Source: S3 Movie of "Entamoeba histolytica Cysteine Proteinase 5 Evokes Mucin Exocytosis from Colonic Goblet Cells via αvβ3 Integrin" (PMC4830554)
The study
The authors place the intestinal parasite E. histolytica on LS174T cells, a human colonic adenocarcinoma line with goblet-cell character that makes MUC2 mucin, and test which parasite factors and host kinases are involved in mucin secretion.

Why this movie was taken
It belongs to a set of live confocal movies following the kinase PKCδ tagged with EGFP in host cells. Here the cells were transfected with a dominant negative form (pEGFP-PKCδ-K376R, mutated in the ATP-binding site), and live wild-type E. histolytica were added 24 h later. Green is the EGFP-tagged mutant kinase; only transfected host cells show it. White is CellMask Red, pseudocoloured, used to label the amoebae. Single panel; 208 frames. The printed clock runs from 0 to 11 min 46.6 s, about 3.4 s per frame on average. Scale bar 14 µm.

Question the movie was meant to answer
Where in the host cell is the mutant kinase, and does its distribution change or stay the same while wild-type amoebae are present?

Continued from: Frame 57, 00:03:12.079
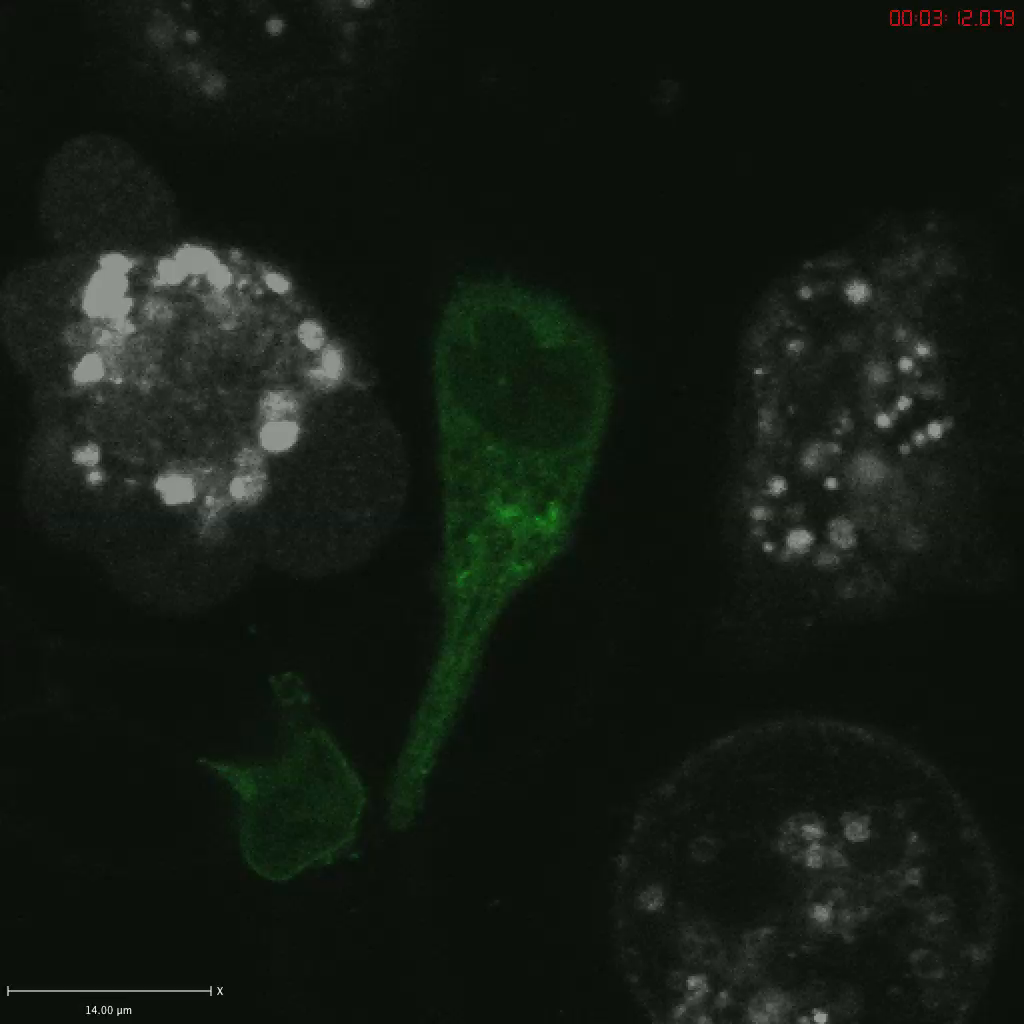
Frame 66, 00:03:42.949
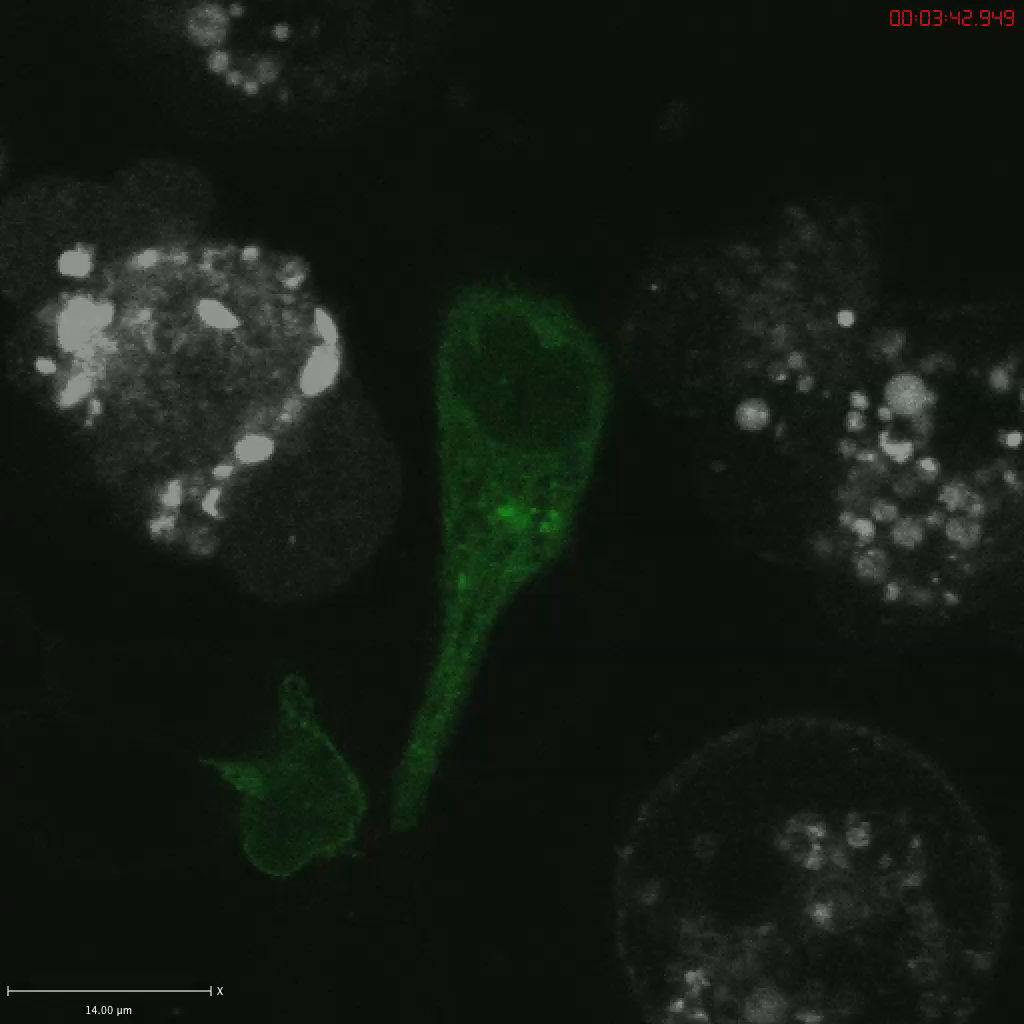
The amoeba on the host's far side changes direction, pushing a nearly vesicle-free lobe toward the nuclear end. The lobe advances about 8 µm over the interval, to roughly 1 µm from the host, while most of the CellMask vesicles shift several micrometres the other way. Pressure probably drives clear cytoplasm in first, and only a few vesicles enter the lobe. Contact is not resolved.

The other amoeba keeps its host-facing lobe but loses its underside lobe from this plane within about 15 s, consistent with cortical retraction. Its upper lobe changes only in the last few seconds, giving way to two lower ones. Two CellMask bodies on its flank become one elongated body that lasts about 17 s, so fusion is more plausible here, although a late notch still allows tight packing.

The mutant kinase loses some of its juxtanuclear net and concentrates in fewer clumps, through membrane rearrangement or focus. The membrane facing either amoeba gains no kinase, even with lobes on both sides.

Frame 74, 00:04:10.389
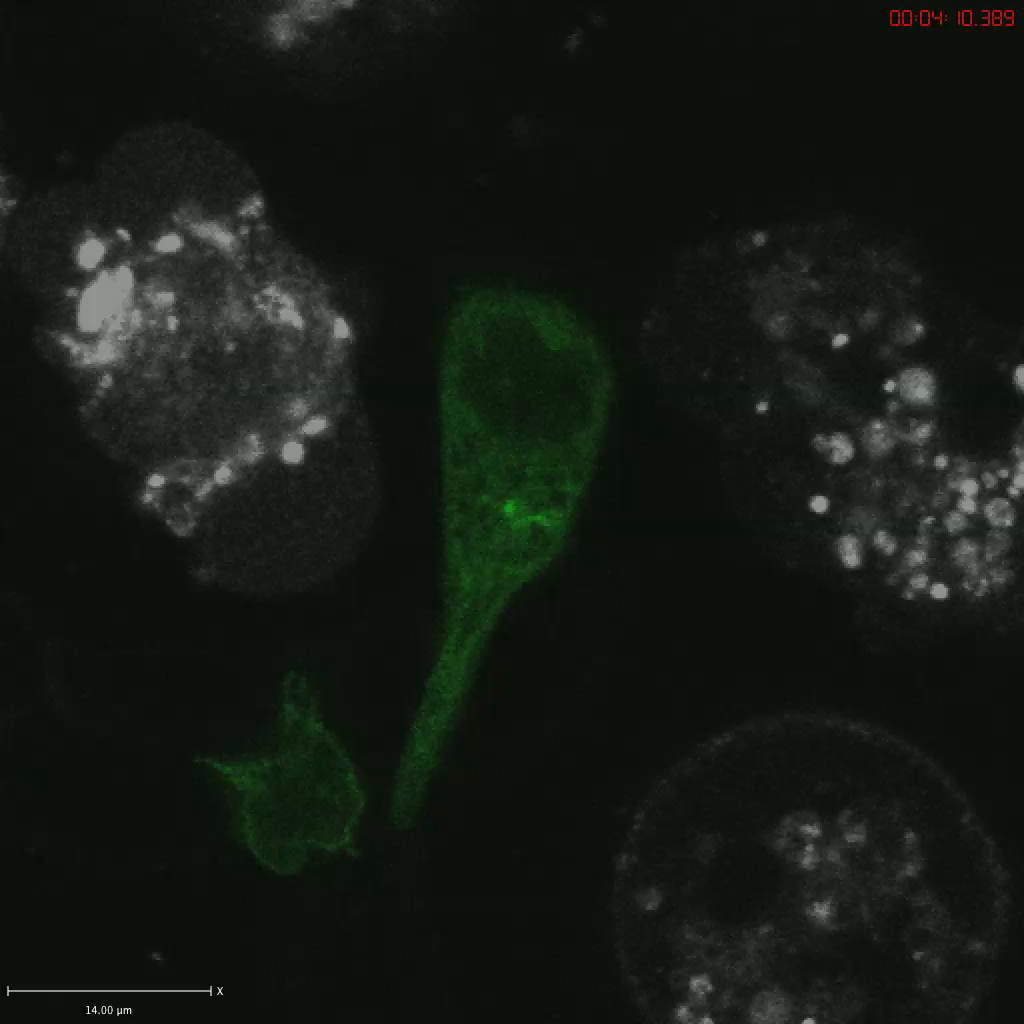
The amoeba beside the host's nuclear end shifts its outflow away from the host. Its upper lobe widens from about 7 to 11 µm, mostly in the first 10–14 s, then holds almost still. A small vesicle cluster enters early, and granular material then settles at the lobe's base. Meanwhile, the host-facing lobe shrinks and CellMask vesicles move into its base, widening the gap to about 4 µm. Competing blebs sharing one pressurised cytoplasm would explain both. The elongated flank body separates into two, which then move apart, so my fusion reading was probably wrong.

The opposite amoeba also draws its host-facing lobe back, by 1–2 µm, while some vesicles appear nearer its base. The rounded amoeba keeps nearly the same vesicle pattern, which argues against a large focus shift.

The flattened transfected neighbour begins to set off a bulge about 4 µm wide at its lower margin: a kinase-rich line grows inward from its edge and partly divides the bulge from the body. This may be the first stage of blebbing, without an amoeba touching it in this plane.

The mutant kinase's juxtanuclear clumps become one spot with a thin branched streak, probably local membrane rearrangement, though slight drift is possible. The main cell's edge gains nothing facing either amoeba, but both have now retreated without visible contact, so this remains a test of proximity.

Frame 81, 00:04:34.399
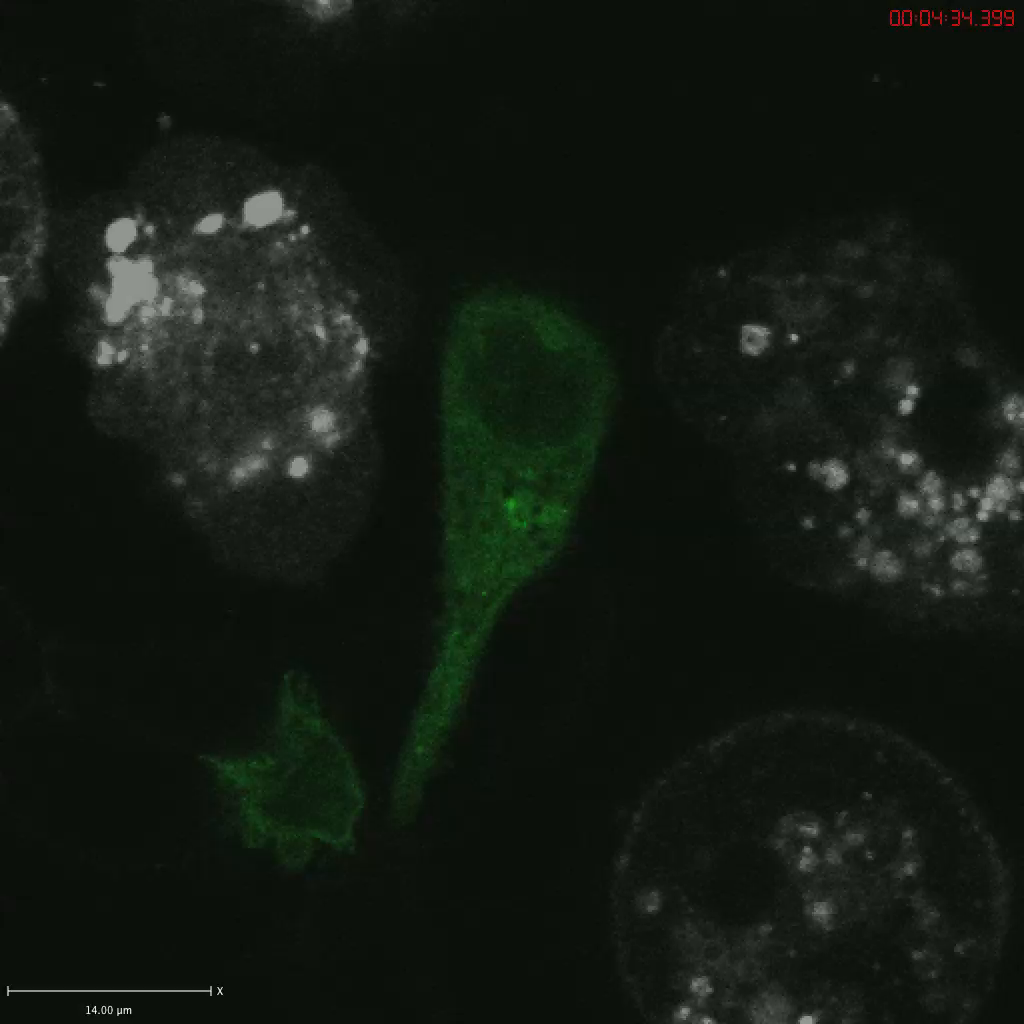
The amoeba beside the host's nuclear end redirects its outflow toward the host again. Its far-side clear lobe draws in about 4 µm, while its granular flank advances roughly 1 µm. In the last 10 s or so, a faint vesicle-free lobe spreads from the upper host-facing flank to about 2.5 µm from the host. This again fits one pressurised cytoplasm being redistributed among blebs. The vesicle-packed knob fades, by dispersal or leaving focus. At the upper lobe's base, a loose CellMask patch condenses within about 17 s into one bright body nearly 3 µm long. Clustering or fusion is plausible, but earlier separations urge caution. Another amoeba arrives on the far side. The opposite amoeba draws its host-facing edge back about 1 µm as a large vesicle appears inside that lobe, so granular contents may be entering it.

The flattened neighbour's bulge narrows to a rounded bleb 2–3 µm wide, cut off from the body by a continuous kinase line. Membrane has probably parted from a cortex left behind, again without visible amoeba contact.

In the host, the mutant kinase's branched streak becomes a small net around dark bodies, probably local membrane movement or slight drift. The edge still gains no kinase.

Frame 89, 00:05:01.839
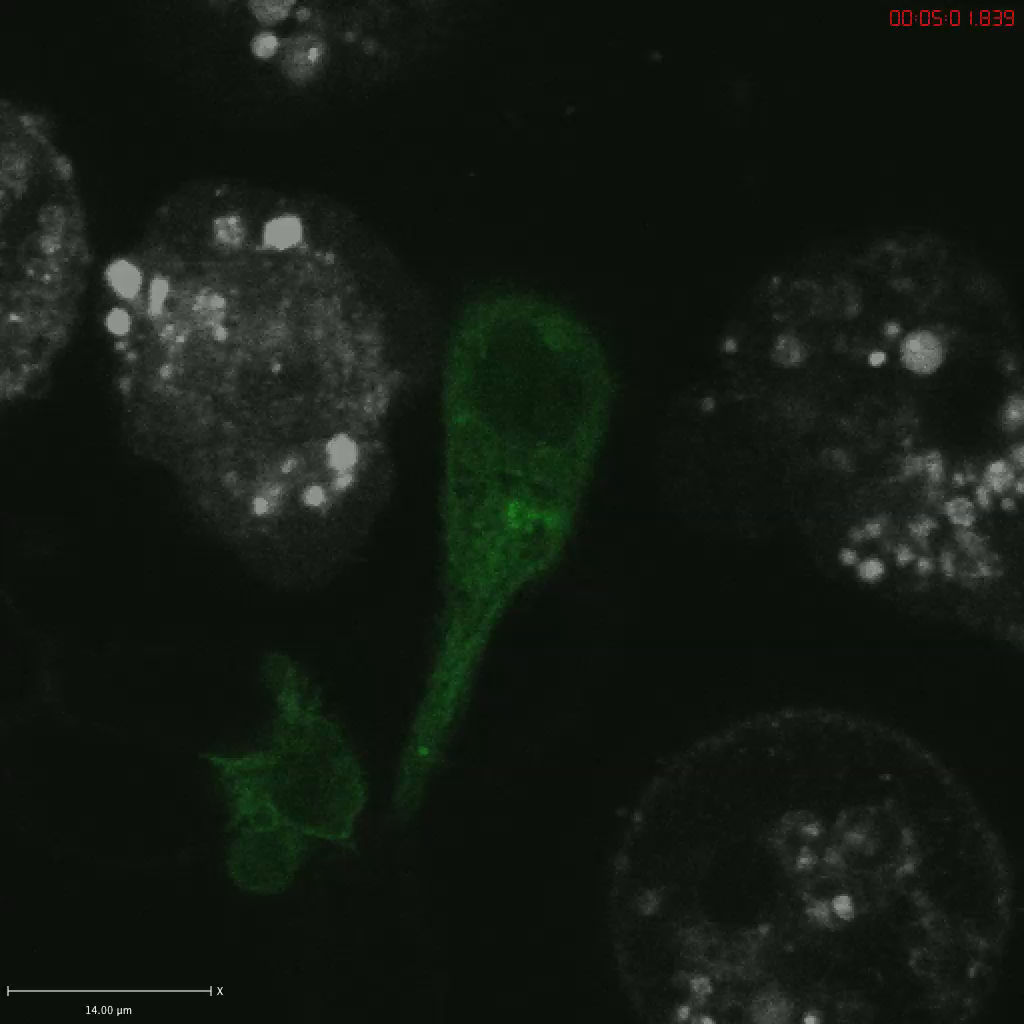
The flattened transfected neighbour inflates a second, larger bleb, about 5 µm across, beside the small one already on its lower margin. Most of the swelling occurs in the first 10–14 s, absorbing the smaller bleb, and then it holds. The mutant kinase fills it, while a brighter kinase line remains across its base and a small kinase-rimmed ring forms beside that line, as if membrane lifted from a cortex left behind. The ring seen earlier lay on the opposite projection, so this bleb does not arise from it. No amoeba visibly touches this cell here, so parasite injury, general stress and spontaneous blebbing all remain possible.

The amoeba beside the host's nuclear end draws in its far side by about 3 µm and shifts its granular core about 2 µm. Its clear lobe now reaches the host edge, with no gap resolved, though contact is unproven. Its far-side CellMask mass separates into several bodies, so it was a cluster. The opposite amoeba's lobe loses granules again, weakening my idea that they were entering it.

In the host, the mutant kinase's juxtanuclear net condenses into a streaky clump and a spot stands out in the process. As the clear lobe arrives, a faint single spot also appears just inside the amoeba-facing edge, but the membrane around it gains no kinase.

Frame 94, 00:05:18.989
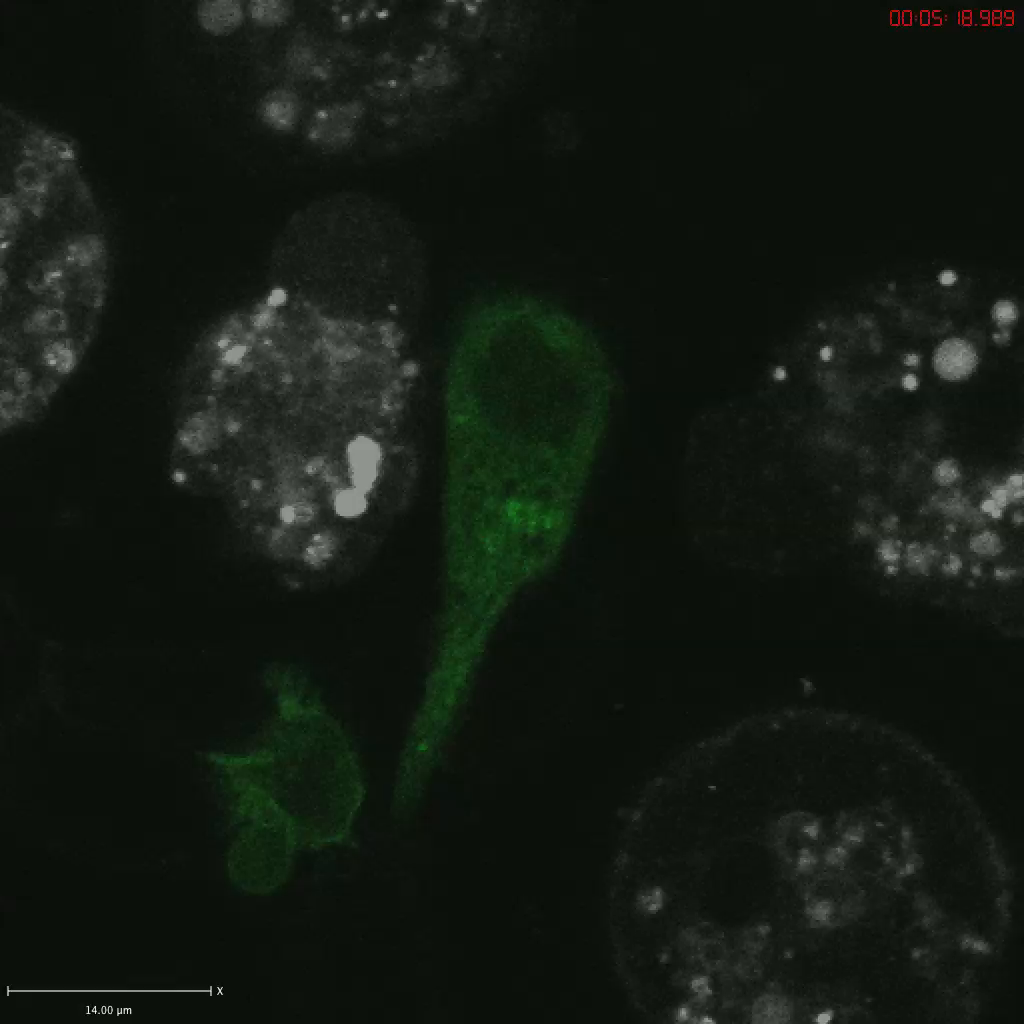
The amoeba beside the host's nuclear end stores, then releases, pressure. For about 10 s its outline and CellMask vesicles barely move; within the next 7 s its far side draws in about 4 µm, vesicles are swept across the body, and a vesicle-free lobe roughly 10 µm wide bursts from its upper side. Cortical contraction at the rear probably drives this bleb. The faint host-facing lobe is no longer seen, and a gap of about 2 µm reopens, so any contact was brief at most. A CellMask mass appears on that flank within 3.4 s, too fast to separate clustering from focus.

The opposite amoeba shifts its granular core about 2 µm away, leaving a clear host-facing lobe. The top amoeba spreads several micrometres further in.

The flattened neighbour's bleb persists at similar size, while the kinase line across its base becomes less distinct, through cortical remodelling or focus. In the host, the mutant kinase keeps its juxtanuclear clump and gains no rim enrichment.

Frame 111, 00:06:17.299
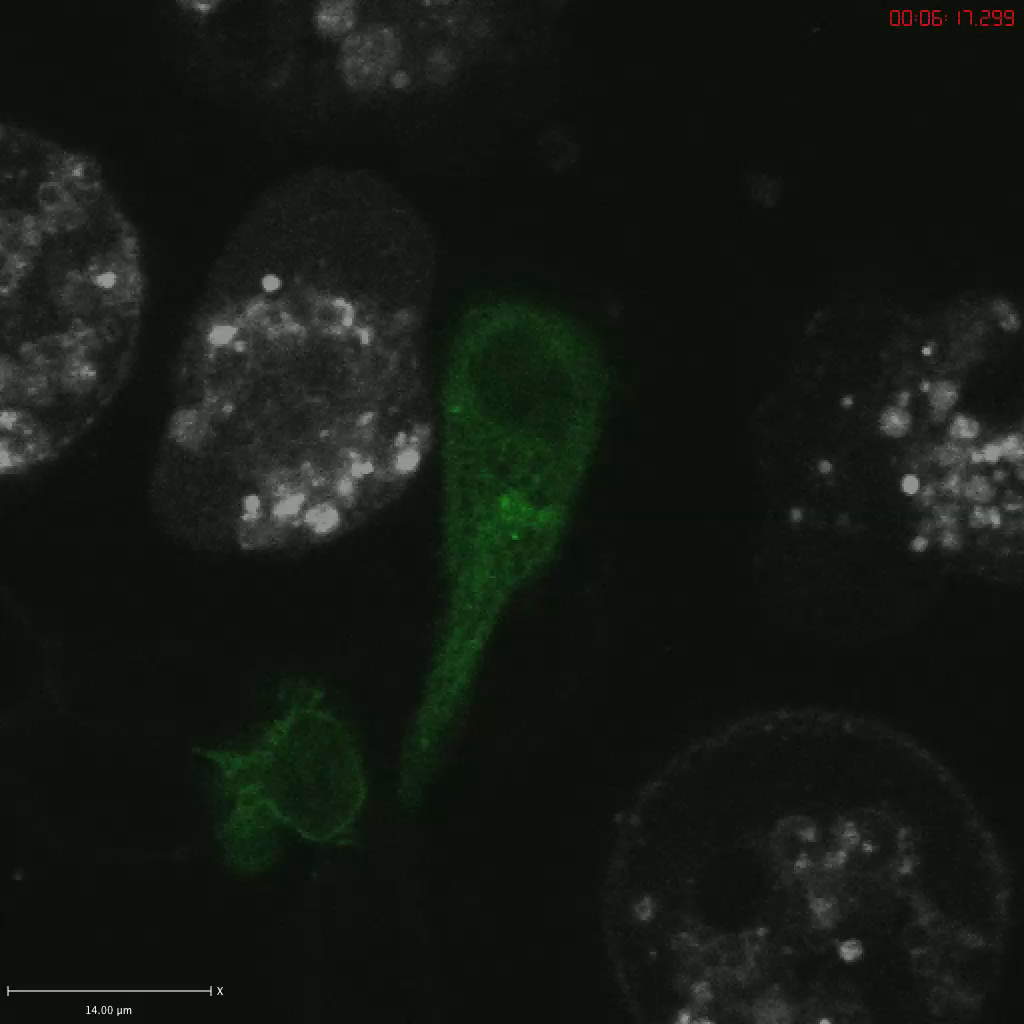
The amoeba beside the host's nuclear end switches from rapid surging to slower reshaping. Within 10 s a second clear lobe appears on its lower far side, then both lobes persist, the upper widening from about 10 to 15 µm. CellMask vesicles stay behind the upper lobe's base for nearly a minute, so something there, perhaps remaining cortex, probably holds granular endoplasm back while fluid passes. The large CellMask mass breaks up early and smaller bodies line the lower flank, again favouring clustering over stable fusion. The host-facing flank closes to about 1 µm, without clear contact.

The opposite amoeba withdraws its clear edge about 5 µm, and a few vesicles now lie within the lobe.

The flattened neighbour's bleb becomes smaller and blurrier, about 4 µm across, through partial retraction or movement out of focus.

In the host, the mutant kinase keeps its juxtanuclear pool. The spot just inside the amoeba-facing edge sharpens as the flank closes in, first seen when the amoeba's clear lobe arrived near 5:00, yet no broader membrane recruitment follows. The nucleus narrows and begins to fill in, the first sign that the plane is leaving it.

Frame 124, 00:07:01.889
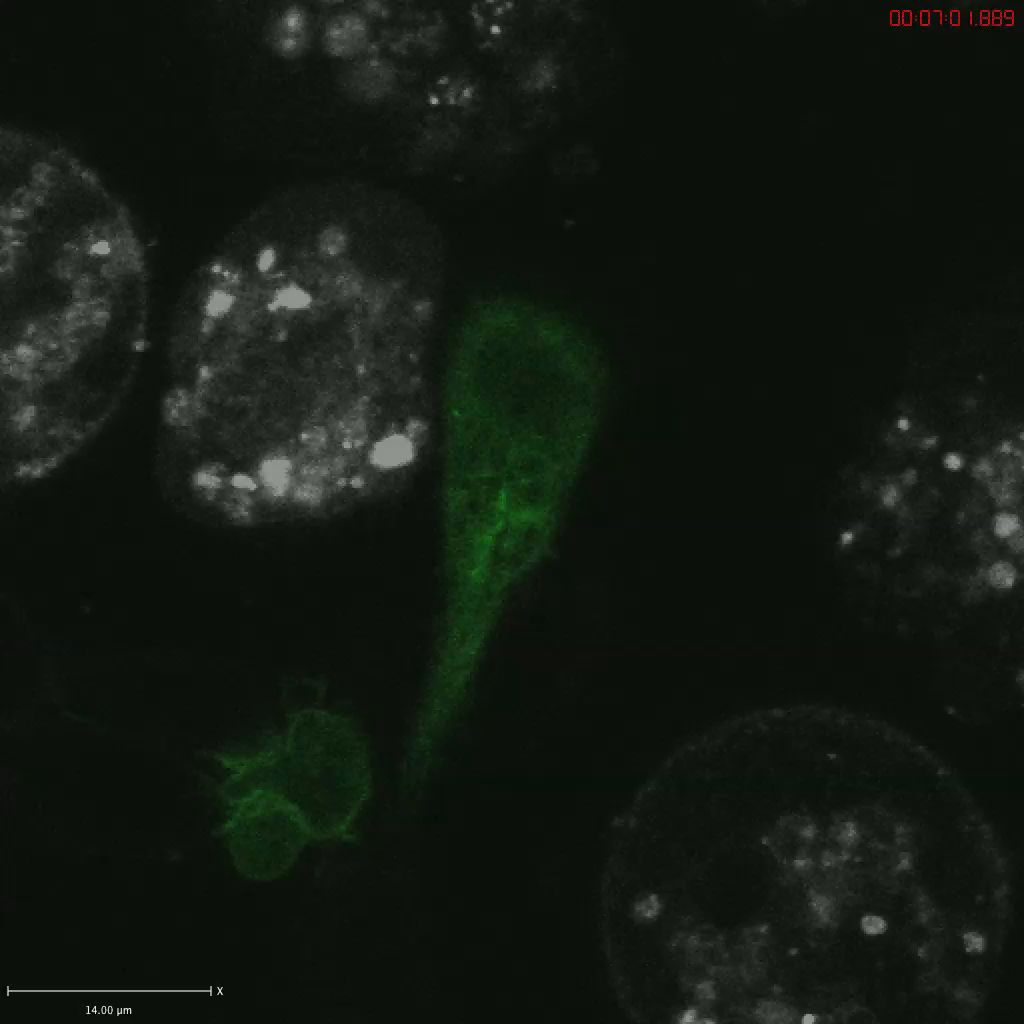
The amoeba beside the host's nuclear end stops surging and lets granular endoplasm into its clear lobes. The upper lobe barely changes outline, but in the last 10–14 s CellMask vesicles cross its base by a few micrometres, so whatever held them back probably gives way or disassembles. The lower lobe draws in nearly 2 µm as vesicles fill its edge. Two CellMask bodies, one at the upper base and one on the host-facing flank, consolidate from smaller pieces and stay compact for about 30 s, making fusion or tight clustering more credible here. The opposite amoeba withdraws its clear lobe by several micrometres.

The flattened neighbour's bleb becomes round again, about 5 µm across, with a sharper kinase rim and base line; it re-expands or comes better into focus.

In the host, the mutant kinase spreads from its clump into streaks and a net around dark bodies, while the nuclear boundary blurs and the process shortens in this plane, so focus drift probably contributes. The amoeba-facing membrane still gains no kinase beyond its single spot despite a gap of about 1 µm.

